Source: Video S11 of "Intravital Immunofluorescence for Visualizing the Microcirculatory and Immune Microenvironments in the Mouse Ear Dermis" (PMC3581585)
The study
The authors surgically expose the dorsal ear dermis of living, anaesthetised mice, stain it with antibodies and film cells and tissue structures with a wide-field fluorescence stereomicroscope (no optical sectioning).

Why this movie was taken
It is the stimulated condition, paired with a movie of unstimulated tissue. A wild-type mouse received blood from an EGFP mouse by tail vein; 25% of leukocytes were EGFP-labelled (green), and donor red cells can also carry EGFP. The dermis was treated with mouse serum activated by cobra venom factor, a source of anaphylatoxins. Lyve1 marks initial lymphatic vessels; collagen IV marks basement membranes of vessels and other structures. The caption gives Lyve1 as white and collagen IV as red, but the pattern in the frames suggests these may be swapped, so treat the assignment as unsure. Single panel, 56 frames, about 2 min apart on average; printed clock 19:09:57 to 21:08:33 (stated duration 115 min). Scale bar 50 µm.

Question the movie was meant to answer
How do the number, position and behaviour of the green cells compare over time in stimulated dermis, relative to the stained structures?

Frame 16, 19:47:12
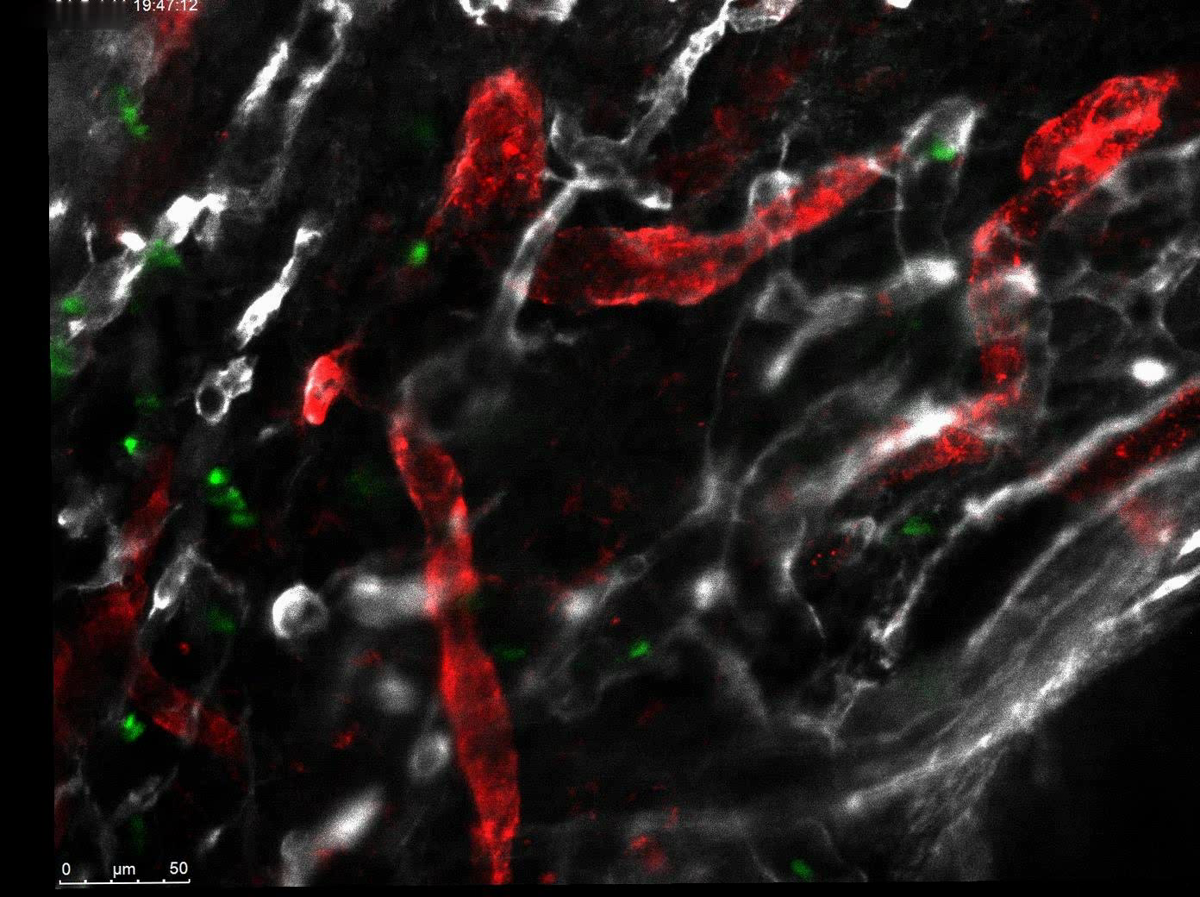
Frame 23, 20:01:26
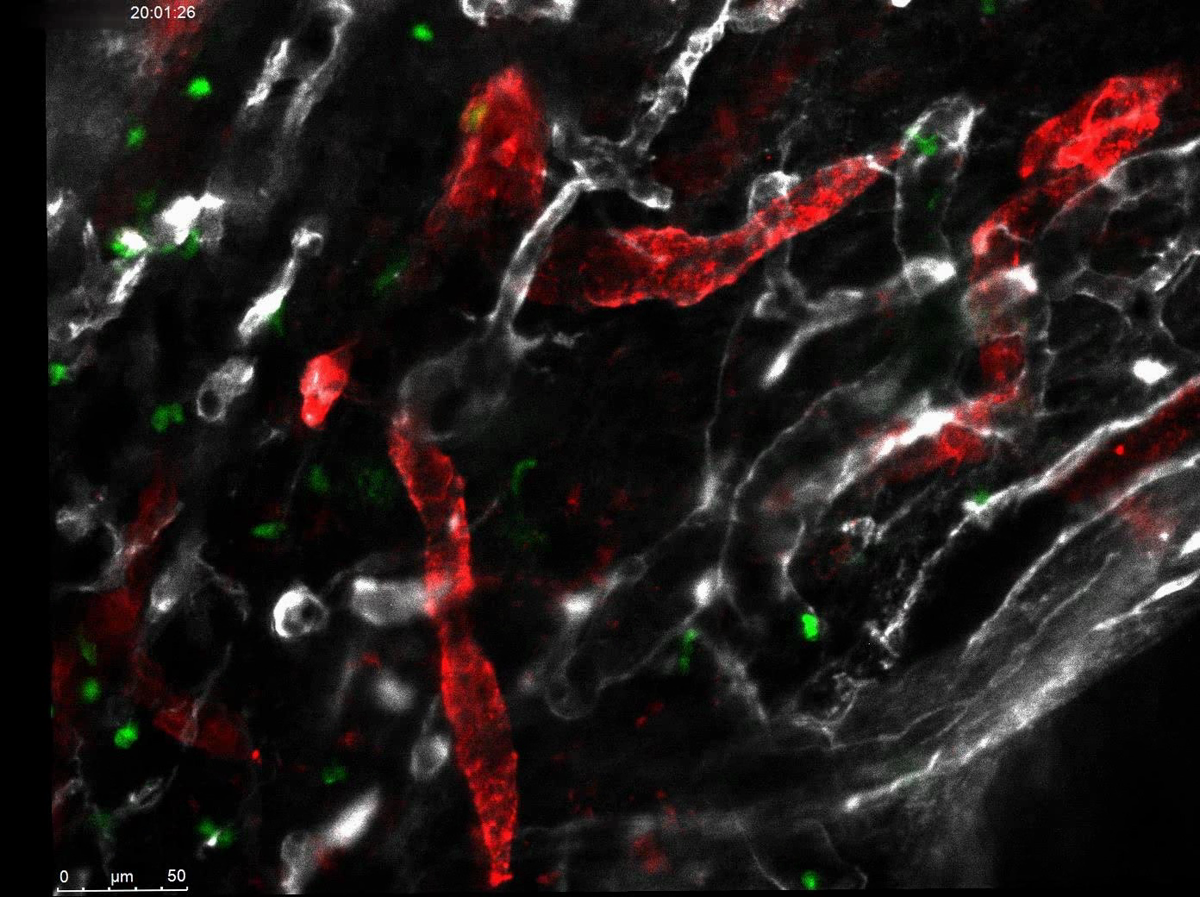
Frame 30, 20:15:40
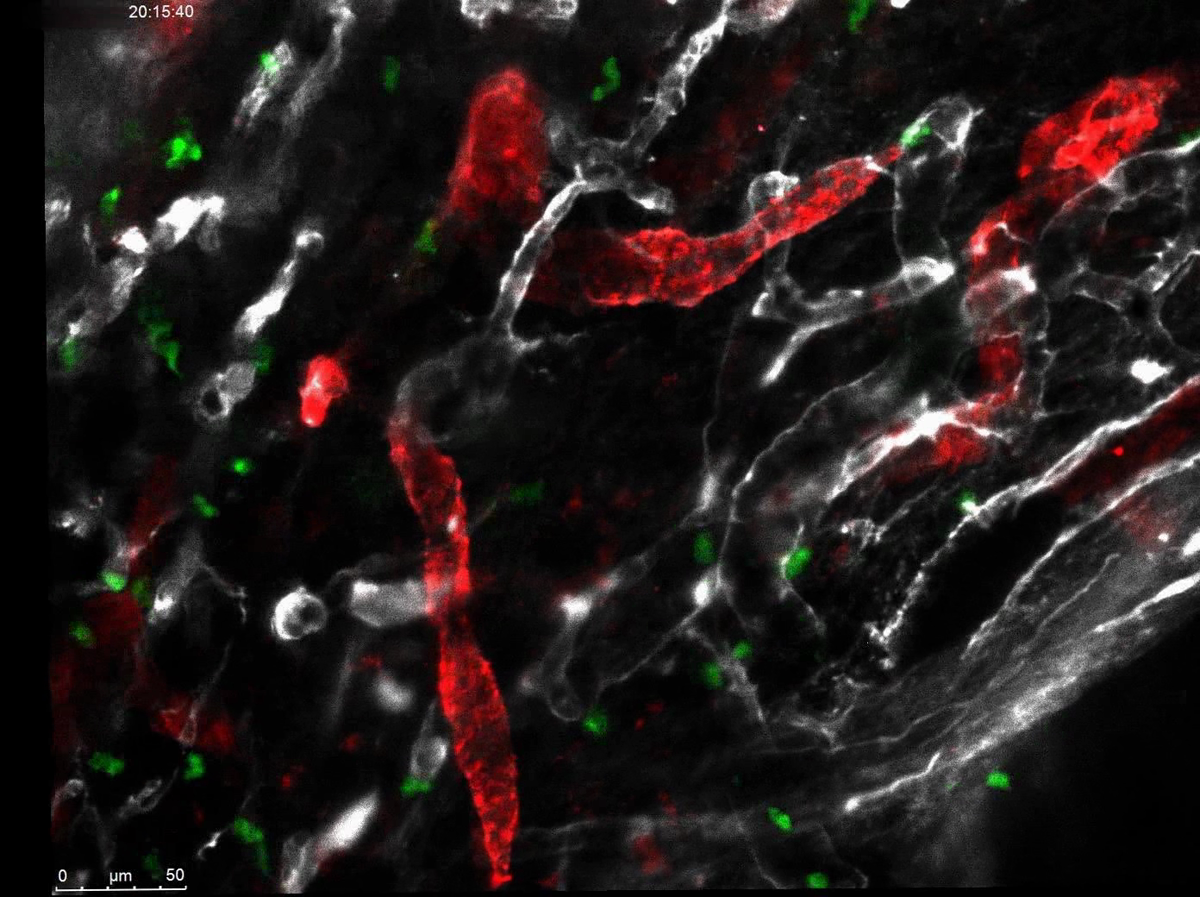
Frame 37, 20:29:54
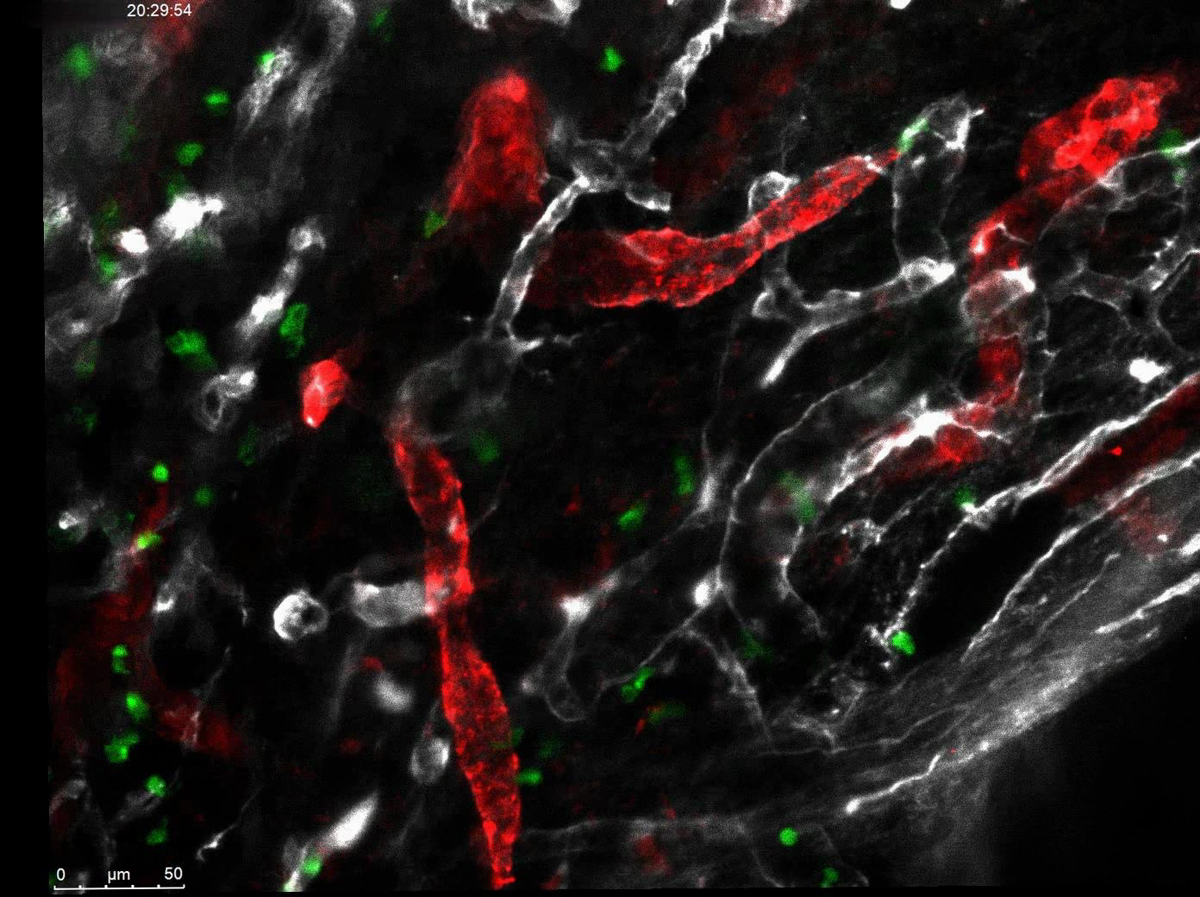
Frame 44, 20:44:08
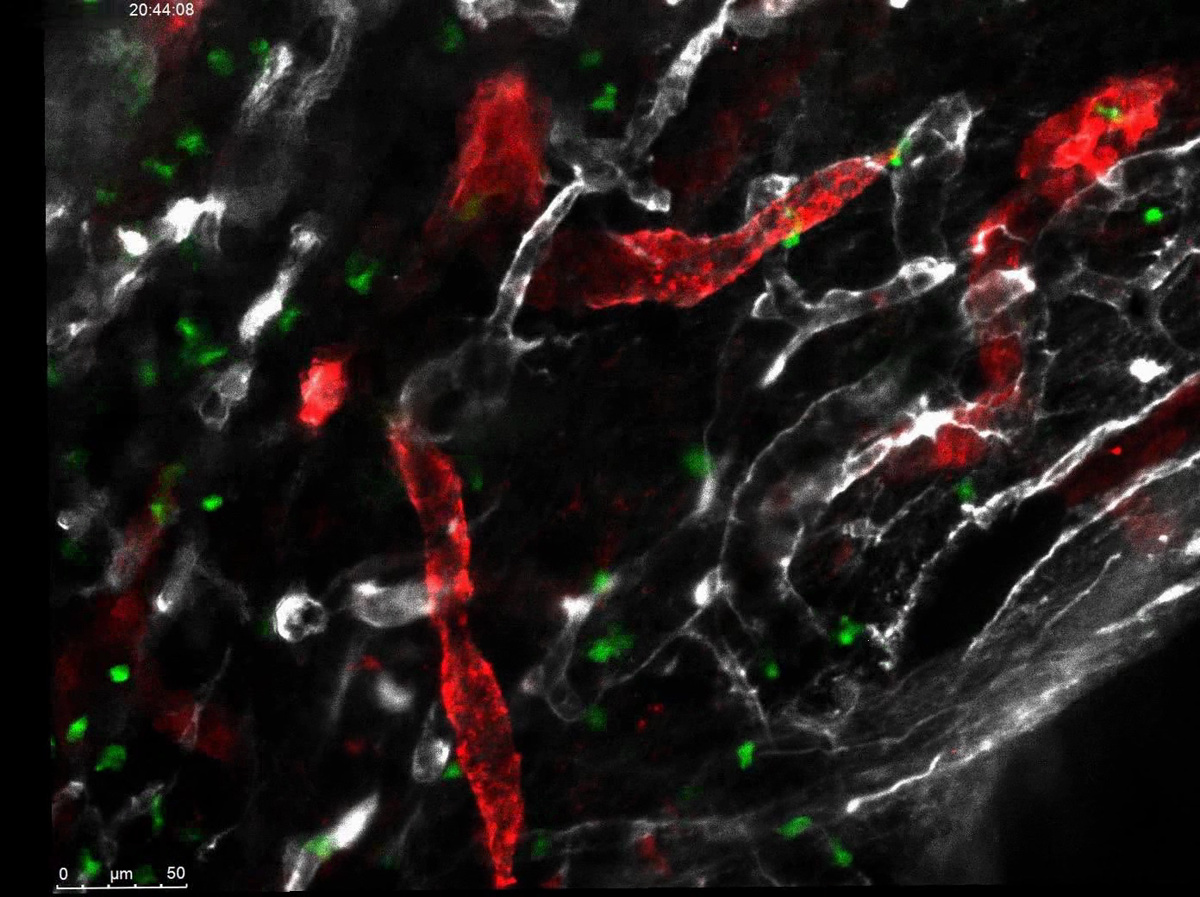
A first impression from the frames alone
One donor cell stays at the lymphatic tip for over 80 minutes, slides onto it, then becomes compact and stops. Seen: an EGFP body is present here in the sampled frames from 19:47:12, and EGFP was already there by frame 12, before the recording break. Through frames 30-41 it stretches along the wall. By frames 43-44 it overlaps the Lyve1-like tip as a smaller, compact spot and stays there to the end, while most neighbours keep moving. Inference: the stretch, short slide, compaction and arrest could be a cell squeezing through a discrete portal, being held at a valve or a capillary-to-collector transition, or being taken up by another cell. Simple adhesion above or below the tip is equally possible in wide-field images.

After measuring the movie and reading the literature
White blood cell stalls, two-lobed, at lymphatic tip
In one film of inflamed mouse ear skin, a green donor-cell signal, probably one white blood cell, stayed about an hour and a half at the narrow end of one lymphatic vessel, crept along a wall, then shifted within about four minutes onto the tip and stayed there in two lobes without shrinking; whether it entered the vessel cannot be told.

What cannot be settled comes first: this film has no depth, no lumen tracer and no valve marker, so neither entry into the lymphatic nor a portal can be tested, and my test of whether this is one cell came out partly against it.

In ear skin inflamed by complement fragments, most green donor cells move too far in two minutes to be linked. One body at one lymphatic tip behaves differently. It appears between the walls of a white conduit at frame 11, reaches the loop by frame 13, and green signal is there in all 44 remaining frames, about 94 minutes. Its steps are the smallest of the longest runs. The first reader was right about the stay.

The reader was wrong that it shrinks. Between frames 41 and 43 the upper part empties as a lobe fills at the red tip: the lobe's share goes 0.15, 0.55, 0.89. Area and total green do not fall. It then stays two-lobed for 14 of 14 frames, about 28 minutes, with some signal shifting back at frames 51-53. Focus, drift and colour shift do not explain this.

Is it one cell? The emptying and filling, and the lack of any bright second body within 60 µm in frames 39-42, say probably. But total green jumps 1.5-fold at frame 42. I had put this down to clipped collagen signal; when tested, clipping accounts for almost none of it. Frames 51-52 are brighter than nine in ten isolated green objects, and a faint body lies in the conduit at frame 41. A second cell rising from depth is possible; I give it 0.3.

If it is one cell, its shape fits a leukocyte part-way across a wall, but equally one bent over the tip. Direction is open: this cell and another lie between the conduit walls earlier, so it may be leaving that conduit. Uptake or death has little support.

Long pauses are not special to this site: 6 of 595 runs last 20 frames or more, and a small green body in unstimulated tissue stays throughout. None of four other movies repeats the event, and only one has the same stains.

The paper does not mention this cell. It reports the same kind of event in Fig 6d, 8 minutes of stopping, squeezing and rounding, with the same caveat. Confocal work puts neutrophil crossing of lymphatic walls at 4.5 minutes, and hour-long arrest inside lymphatics is known for dendritic cells. What is left is one longer, unresolved case.

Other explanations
1. One cell adhering or bent above or below the tip, no crossing: 0.3. For: no depth information; other cells linger in matrix. Against: nothing decisive; the sharp transfer at the junction is only suggestive.
2. Two cells overlapping or one replacing another from frame 42: 0.3. For: 1.5-fold jump in total green, 54-56k in frames 51-52, faint body in the conduit at frame 41. Against: upper body empties as the lobe fills, and no bright second body within 60 µm in frames 39-42, so the second would have to arrive from depth.
3. Leaving the conduit, not entering the lymphatic: about 0.15 (half of the wall-crossing share). For: the cell at frame 11 and another at frames 20-21 lie between the conduit walls. Against: projection only; whether the conduit is blood or pre-collector is unknown, and green flicker there was inconclusive.
4. Held at a valve or capillary-to-collector transition, 0.1 (overlaps 1 and 3). For: oblique white lines in the loop; such transitions exist. Against: no marker.
5. Uptake or death, below 0.05. Against: EGFP is not lost and lobes still exchange signal.
6. Focus, drift or channel shift as cause of the frame 42 change, below 0.05.

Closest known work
Nearest: PMC3581585 (opened, source), Fig 6d and Video S12: stop, squeeze and rounding at a lymphatic wall for 8 min. Left as new here: only the place (a Lyve1-positive tip) and the longer stay, in one case.
PMC5347029 (opened, passages): confocal; neutrophils cross lymphatic endothelium in 4.5±0.6 min and crawl inside at 4.3 µm/min. Side of wall known there, unknown here.
PMC6440485 (opened, passages): ~10% of dendritic cells inside mouse ear lymphatic capillaries stay arrested for 60 min. Long arrest is thus known; different cell.
PMC13694715 (opened, passages): wild-type neutrophils stay attached to venular exit sites ~12 min, ~80% of GPR84-null ones over 30 min with tails or rounded arrest. Similar shape and time, blood venule, mutant.
PMC11294460 (opened, passages): dendritic cells arrest and cross at lymphatic multicellular junctions. Not at a vessel tip.
PMC8008951 (abstract only): CD44/hyaluronan docking to LYVE-1.

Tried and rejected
Size loss: rejected. Focus or channel shift as cause of overlap: rejected. Clipping as the reason for the rise in green at frame 42: I had assumed this; tested and rejected. Uniqueness of arrest: rejected. Conduit flicker to decide if it carries blood: inconclusive. Overlap as proof of entry: rejected, a cell on the right-hand Lyve1 vessel at frames 40-52 moves on and off. First script failed on an import. Seven literature searches (19, 20, 24, 25, 26, 33, 38) found no report of this site and duration; that is not proof of absence.

